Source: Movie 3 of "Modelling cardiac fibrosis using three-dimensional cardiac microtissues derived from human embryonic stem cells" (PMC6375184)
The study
The authors differentiate human embryonic stem cells (H9 line) into cardiomyocytes and, separately, into mesenchymal stem cells (MSCs), mix the two as single cells in round-bottom ultra-low attachment wells so that they can aggregate into 3D spheroids, and test these as a culture model of cardiac fibrosis.

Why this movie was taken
It is part of the basic description of the mixed spheroids, before any pro-fibrotic treatment. It shows one spheroid of cardiomyocytes and MSCs on day 14; the text cites it for spheroids with 20% MSCs (4:1 mix, 50,000 cells per well). Single panel, greyscale transmitted light, with no fluorescent marker, so the two cell types cannot be told apart. The methods describe recording such spheroids at 37 °C and 5% CO2 on an on-stage incubator. No TGF-β1 or drug is mentioned for this movie. No clock or scale bar is printed; frame interval and scale are not stated. Many of the 481 frames are duplicates.

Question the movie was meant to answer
Does a spheroid made of both cell types show contractile activity, and if so, what is its pattern over time?

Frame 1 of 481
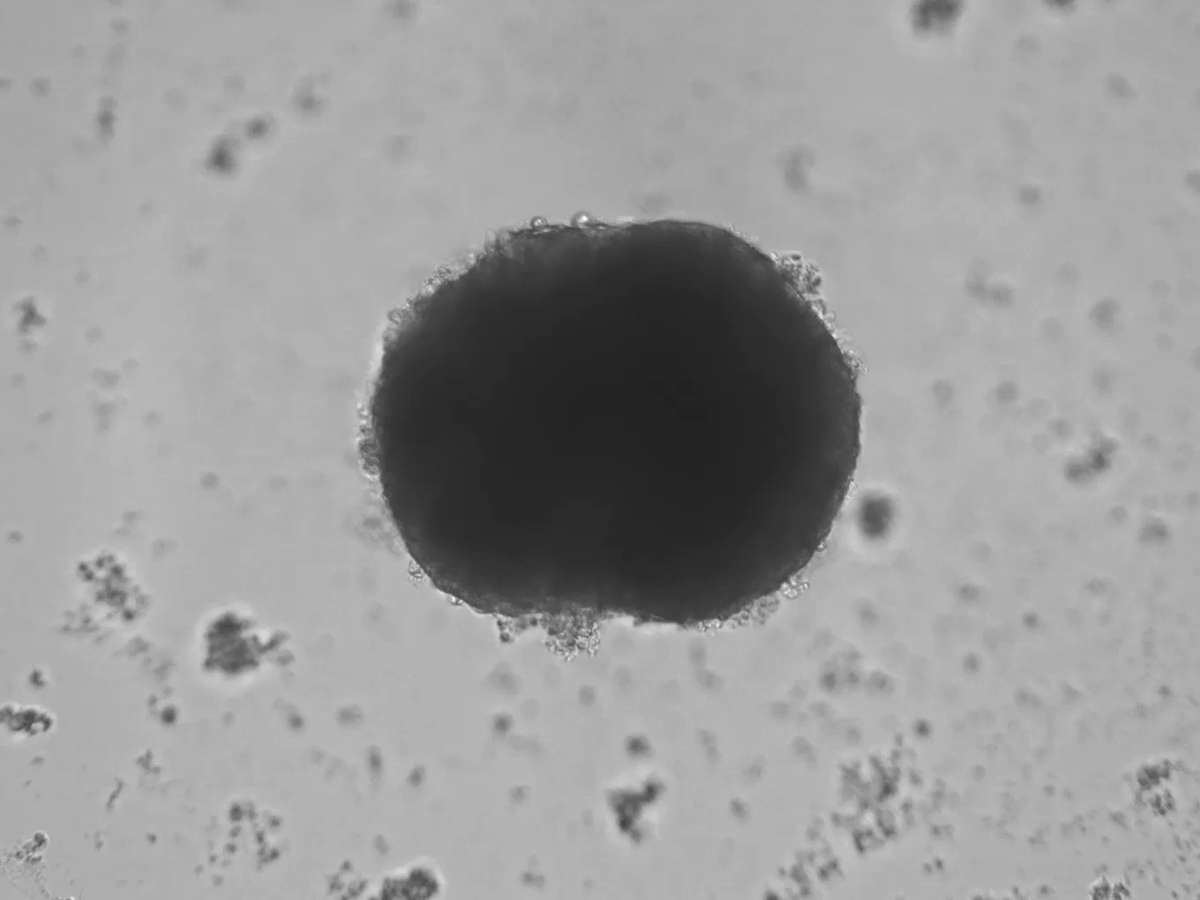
By day 14, the cardiomyocytes and MSCs that were seeded as loose single cells have compacted into one cohesive microtissue: a single body with a mostly smooth, continuous edge, too thick and dense for transmitted light to pass. Shallow notches on two opposite sides suggest two lobes, perhaps from aggregates that fused, though uneven compaction could look the same. Rounded cells and granular clumps cling to the rim and lie scattered in the well; these are probably dead or unincorporated cells.

The cardiomyocytes are the motor. In stem-cell-derived cardiomyocytes generally, spontaneous depolarisation opens calcium channels, the calcium rise engages actin and myosin in the sarcomeres, and gap junctions pass the excitation on so neighbours shorten together. MSCs do not beat; they contribute adhesion and matrix, and can either help bind the tissue or, in excess, interrupt conduction and stiffen it. The movie therefore asks whether a spheroid with about one MSC to four cardiomyocytes still contracts, and whether it does so as one unit and with a regular rhythm.

A single still cannot say whether the tissue is relaxed or mid-contraction. Because the interior is opaque, evidence of beating must come from inward and outward movement of the rim and its attached cells.

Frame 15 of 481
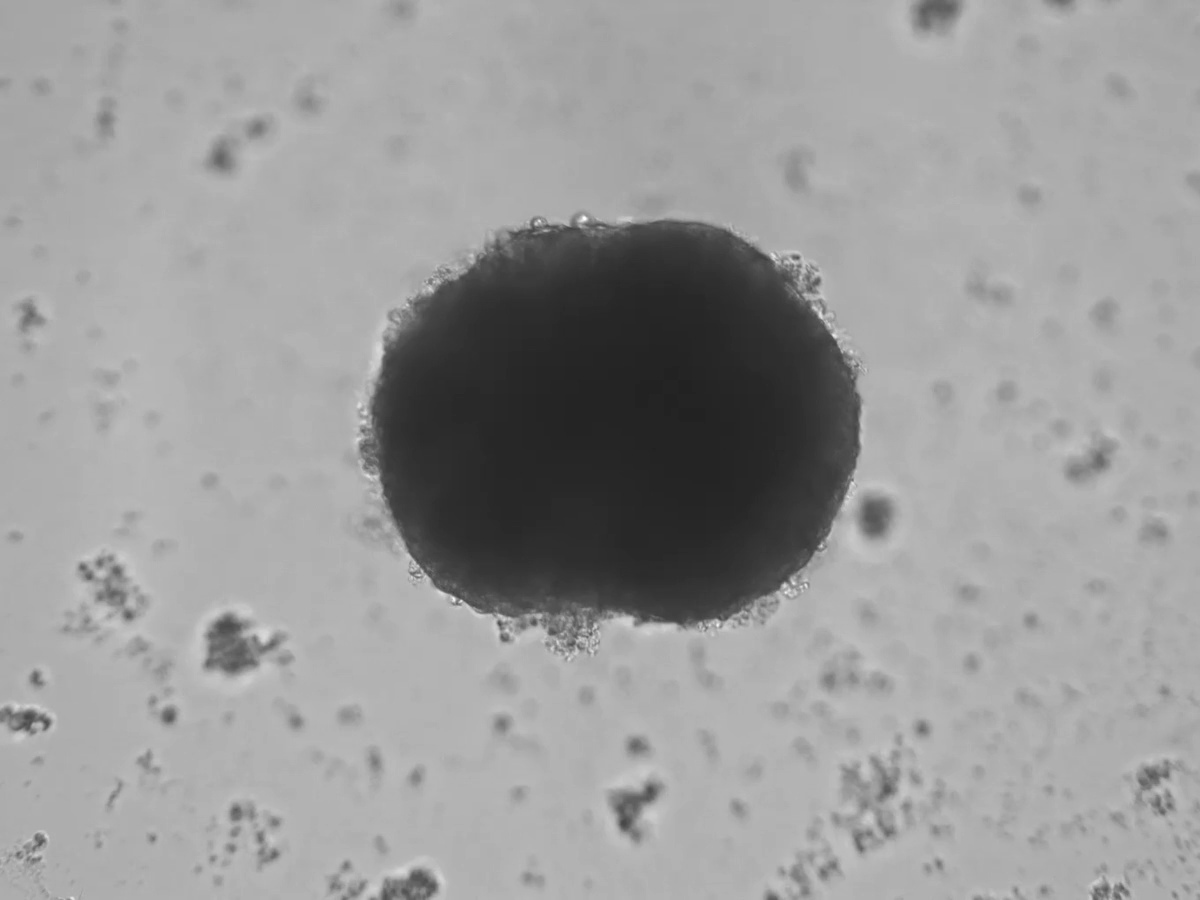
The microtissue stays mechanically quiet over these first frames: its rim, the two notches and the cells clinging to the edge all hold position, with neither inward shortening nor rebound. A sustained contraction would look equally still, but the likelier reading is that the cardiomyocytes are at rest between beats, with cytosolic calcium low and the sarcomeres relaxed while pacemaker-like cells drift toward threshold; none of this is visible here.

The pause does not show that the spheroid cannot beat. Many frames are duplicates and the frame interval is unknown, so the real time sampled may be very short. It does provide a useful baseline: the unattached clumps in the well are also still, so later movement of the rim relative to them would point to the tissue's own contraction rather than to drift of the stage or medium.

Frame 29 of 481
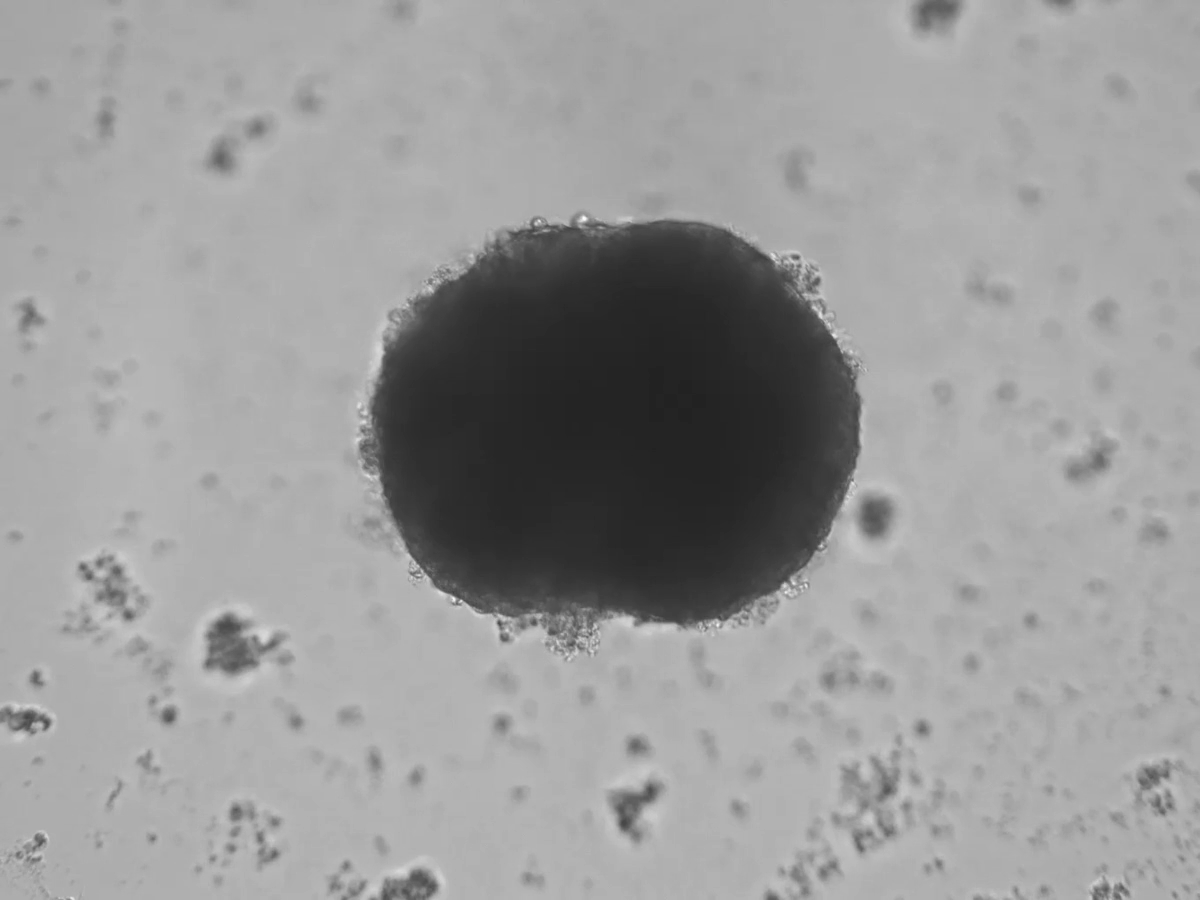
The microtissue remains at mechanical rest: the rim, the notches and the cells stuck to the edge hold the same positions throughout this interval, and no partial twitch appears in either of the two possible lobes. The quiescence therefore seems to involve the whole outline, although weak shortening deep inside the opaque core, or movement along the viewing axis, could go unseen.

The longer stillness fits a diastolic pause somewhat better than a held contraction, since a cardiomyocyte twitch normally ends once calcium is pumped back into the sarcoplasmic reticulum and out of the cell. Without a known frame interval, however, this is still a guess. No beat has yet been seen, so neither contractility nor rhythm can be judged, and the stillness cannot be blamed on the MSCs.

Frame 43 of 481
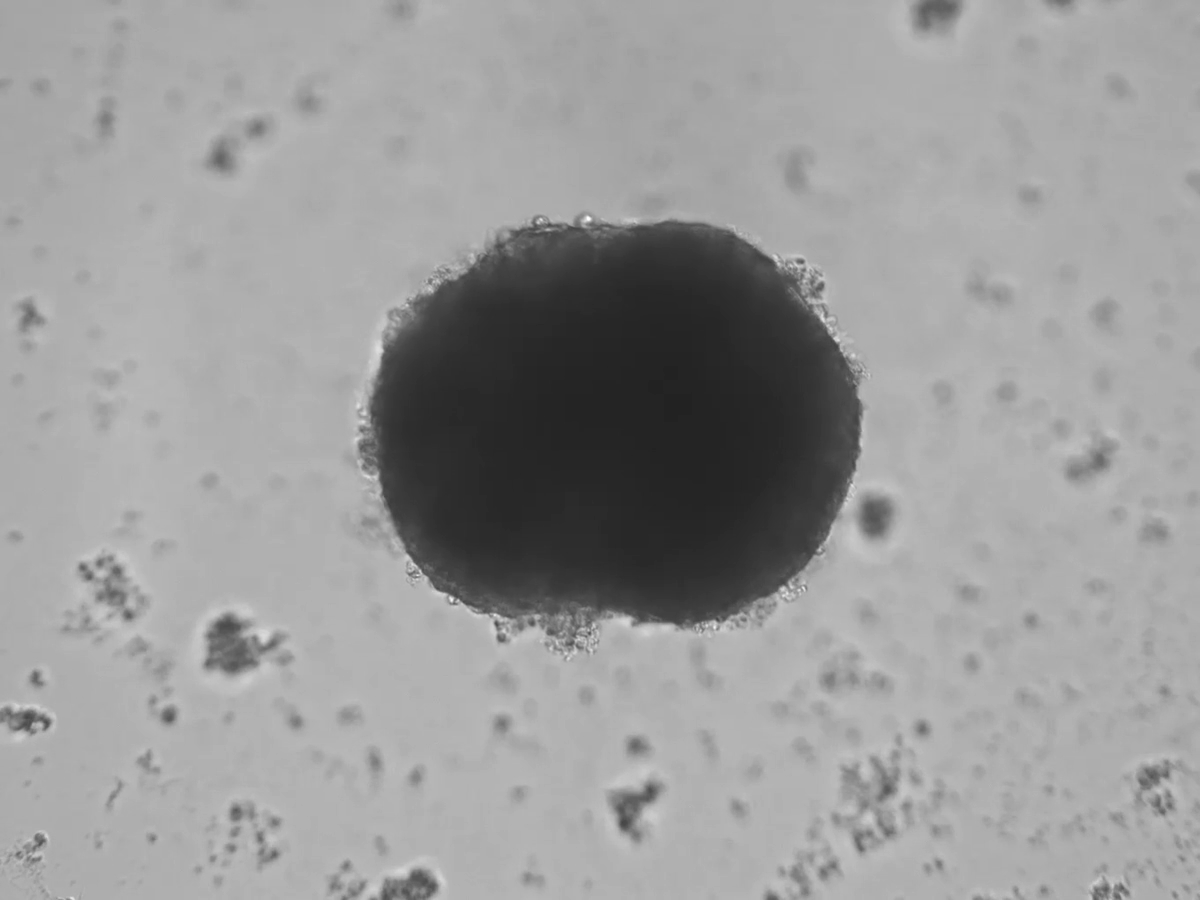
The microtissue beats, and it beats twice in quick succession. After resting through frame 32 its rim starts to move at 33, jumps at 34 and is most displaced at 35-36. It lets go only partly: at 39 the more mobile lobe still holds about half of that displacement. It then contracts again to a second, smaller peak at 42, from which 43 has barely begun to fall. Unattached clumps stay put, so stage drift is unlikely.

The movement is a small turn of a little under one degree. Cells on the top edge and the underside slip in opposite directions. One lobe moves by up to about 1.5% of the spheroid's width and the far flank of the other by only about 0.3%, so the body deforms as well as turns. The outline does not shrink; its long axis lengthens by about 0.5%. Cardiomyocytes probably shorten along uneven directions, some of them along the viewing axis, and because muscle keeps nearly constant volume, shortening along one axis bulges another.

Both lobes move in both twitches, which fits coupled excitation, although one active region could also swing the rest passively. The second twitch starts before the first has relaxed, so calcium was probably still partly raised when the cells were excited again. One pair cannot establish a rhythm.

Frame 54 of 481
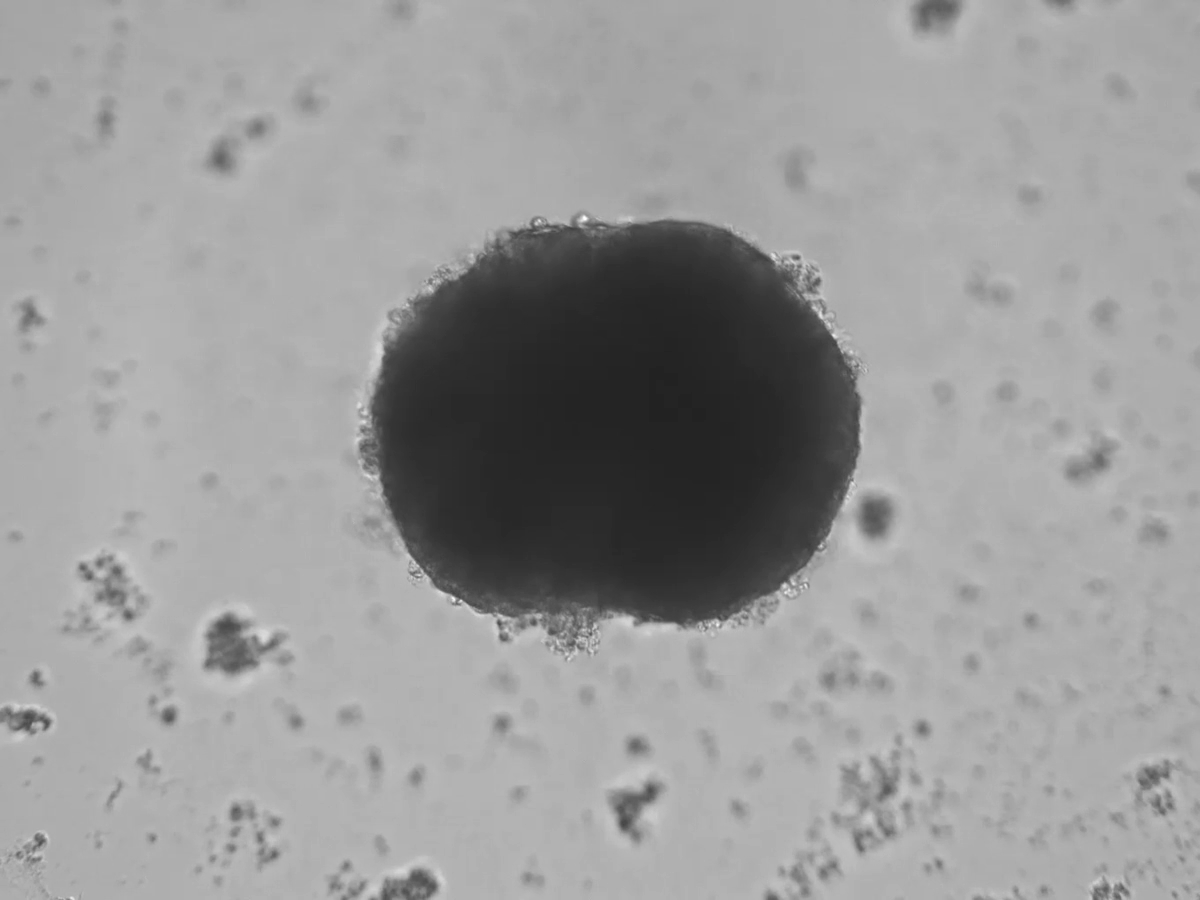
The microtissue ends its paired twitch and relaxes in two stages. Most of the recoil happens in one step between 43 and 44: cells on the top edge and those on the underside slide back together, and by 45 they have recovered over 80% of the displacement. The remainder creeps back over the next ten frames or so, leaving a trace of less than 0.1% of the spheroid's width at 54. Loose clumps in the well do not move, so the tissue itself is recoiling. The fast step fits cross-bridges detaching as calcium is cleared from the cardiomyocytes while stretched matrix and cell junctions spring back; the slow tail is probably viscous creep of matrix and cells, or the last of the active tension fading. The movie shows only the recoil.

Both lobes let go within about a frame of each other, consistent with coupled cells but not proof of it. The two displacements peaked about six frames apart, at 36 and 42, yet no third follows by 54. The tissue therefore does not beat steadily at that spacing; the two twitches belong together as a doublet, followed by rest. Whether the doublet repeats cannot be judged yet.

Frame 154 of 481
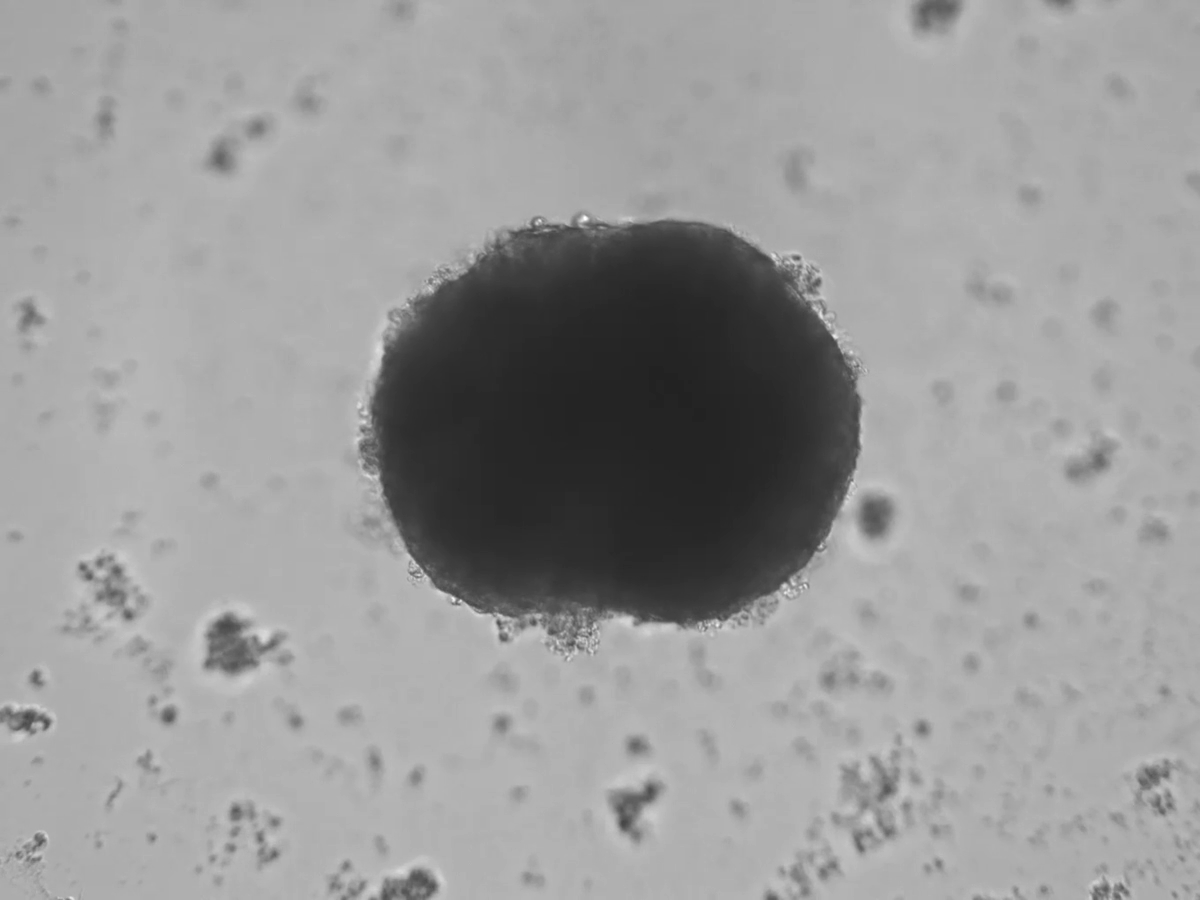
The microtissue repeats its paired contraction twice over this interval. After a long rest its cardiomyocytes contract near frame 87, peak at 89-90, partly relax, contract again to a smaller peak at 95 and let go by 98. A second, closely similar pair runs from about 141 to 151, peaking at 143 and 149. In each, the top edge and underside slip in the same opposite directions as before, by about the same amount. At 154 the tissue is in the slow tail of relaxation, a fraction of a percent of the spheroid's width from full rest.

The rhythm is now visible: pairs start about 53-54 frames apart, with roughly ten frames of activity and more than forty of rest. A pacemaker region probably fires at a steady slow interval and each firing is followed by one extra contraction. The second always begins before the first has relaxed and is always smaller, which fits incomplete recovery of calcium stores or of some cells' excitability, or fewer cells taking part. An early afterdepolarisation, a returning wave, or two regions firing in turn could each produce it. In rodent cardiomyocyte cultures, more than about 10% human MSCs slowed conduction and favoured re-entry (PMC4959759), but an MSC effect cannot be inferred here.

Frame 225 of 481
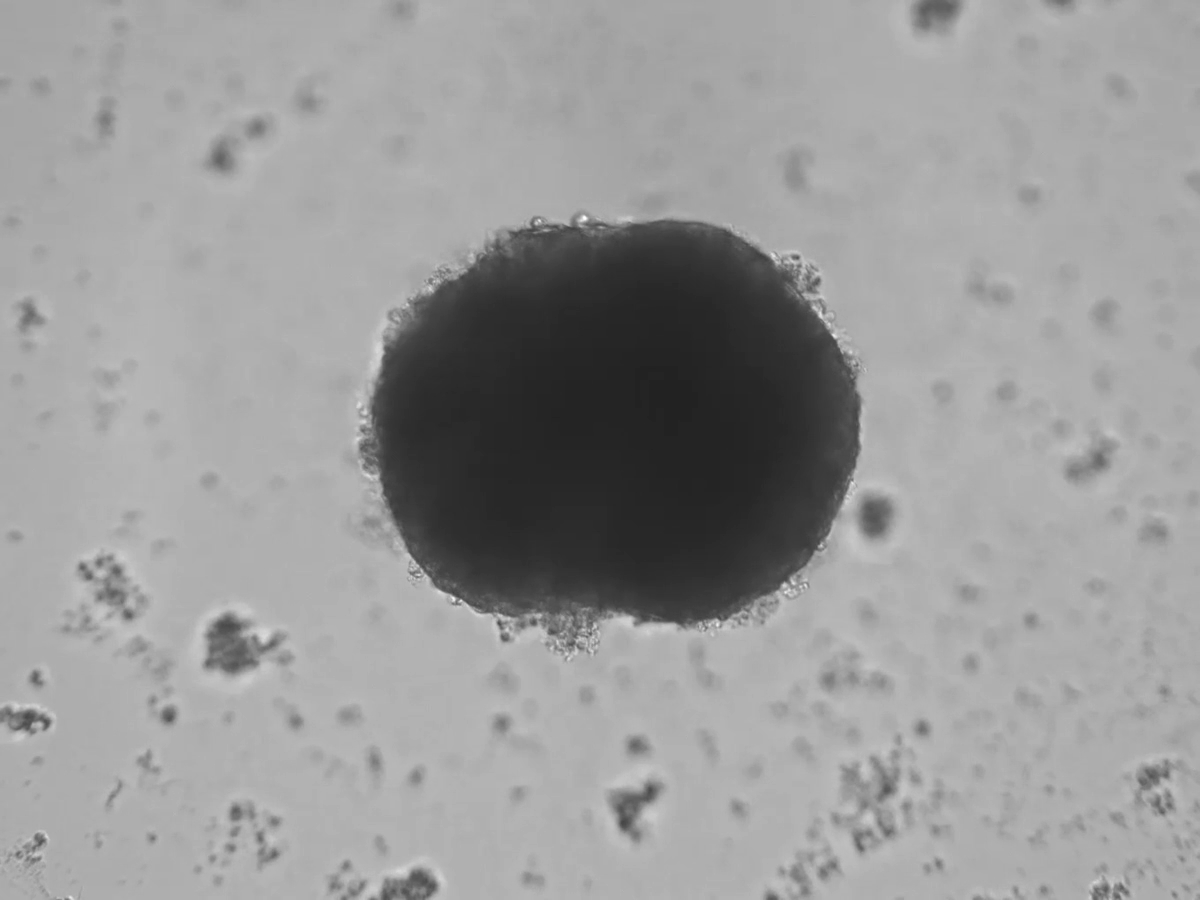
The microtissue makes one more paired contraction and returns to rest. The pair runs from about 194 to 205, with twitch peaks near 197 and 203, the second again about four-fifths as large on the more mobile lobe. By 225 the rim, both notches and the attached cells are back to within about 0.1-0.2% of the spheroid's width of their earlier resting place, so the beat left no lasting shortening, rotation or compaction.

The pair begins about 53 frames after the previous one, so the interval is holding steady and the long rest is a genuine part of the cycle. The same two-peaked shape each time argues against chance extra beats: whatever starts the second contraction is locked to the first. Full recovery between pairs fits calcium being cleared and elastic matrix and junctions restoring shape. It also argues against a build-up of contracture over the time filmed, which calcium overload or energy shortage would be expected to cause. Whether the MSCs influence this rhythm remains unknown.

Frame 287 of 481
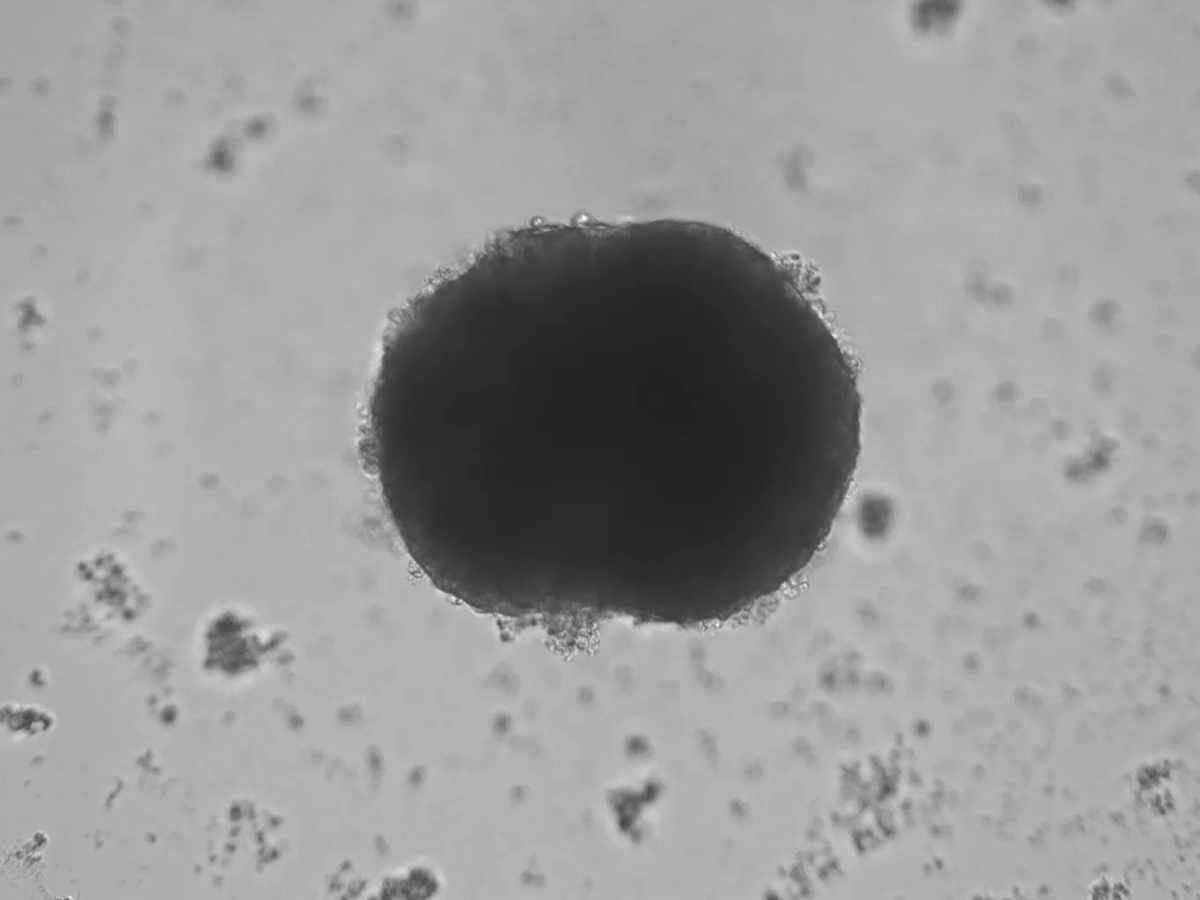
The microtissue contracts once more as a pair, from about frame 250 to 260, with peaks at 252 and 259, and is fully relaxed again at 287: same outline, both notches, and the same cells attached along the top edge and underside. The rim turns in the same direction and by the same amount as in the earlier pairs, so force and pattern of recruitment appear unchanged.

This pair starts about 55 frames after the last, one to two frames later than the earlier spacing. Such a small stretch could be ordinary variation in pacemaker firing or the beginning of a slowing; one interval cannot say. Again both lobes take part in both twitches, and the flank that moves least returns much more fully between the two twitches than the more mobile lobe. The second contraction is therefore not simply one lobe following the other.

The unchanged resting shape says little about MSC activity, because matrix deposition and compaction generally take hours to days, probably far longer than this recording.

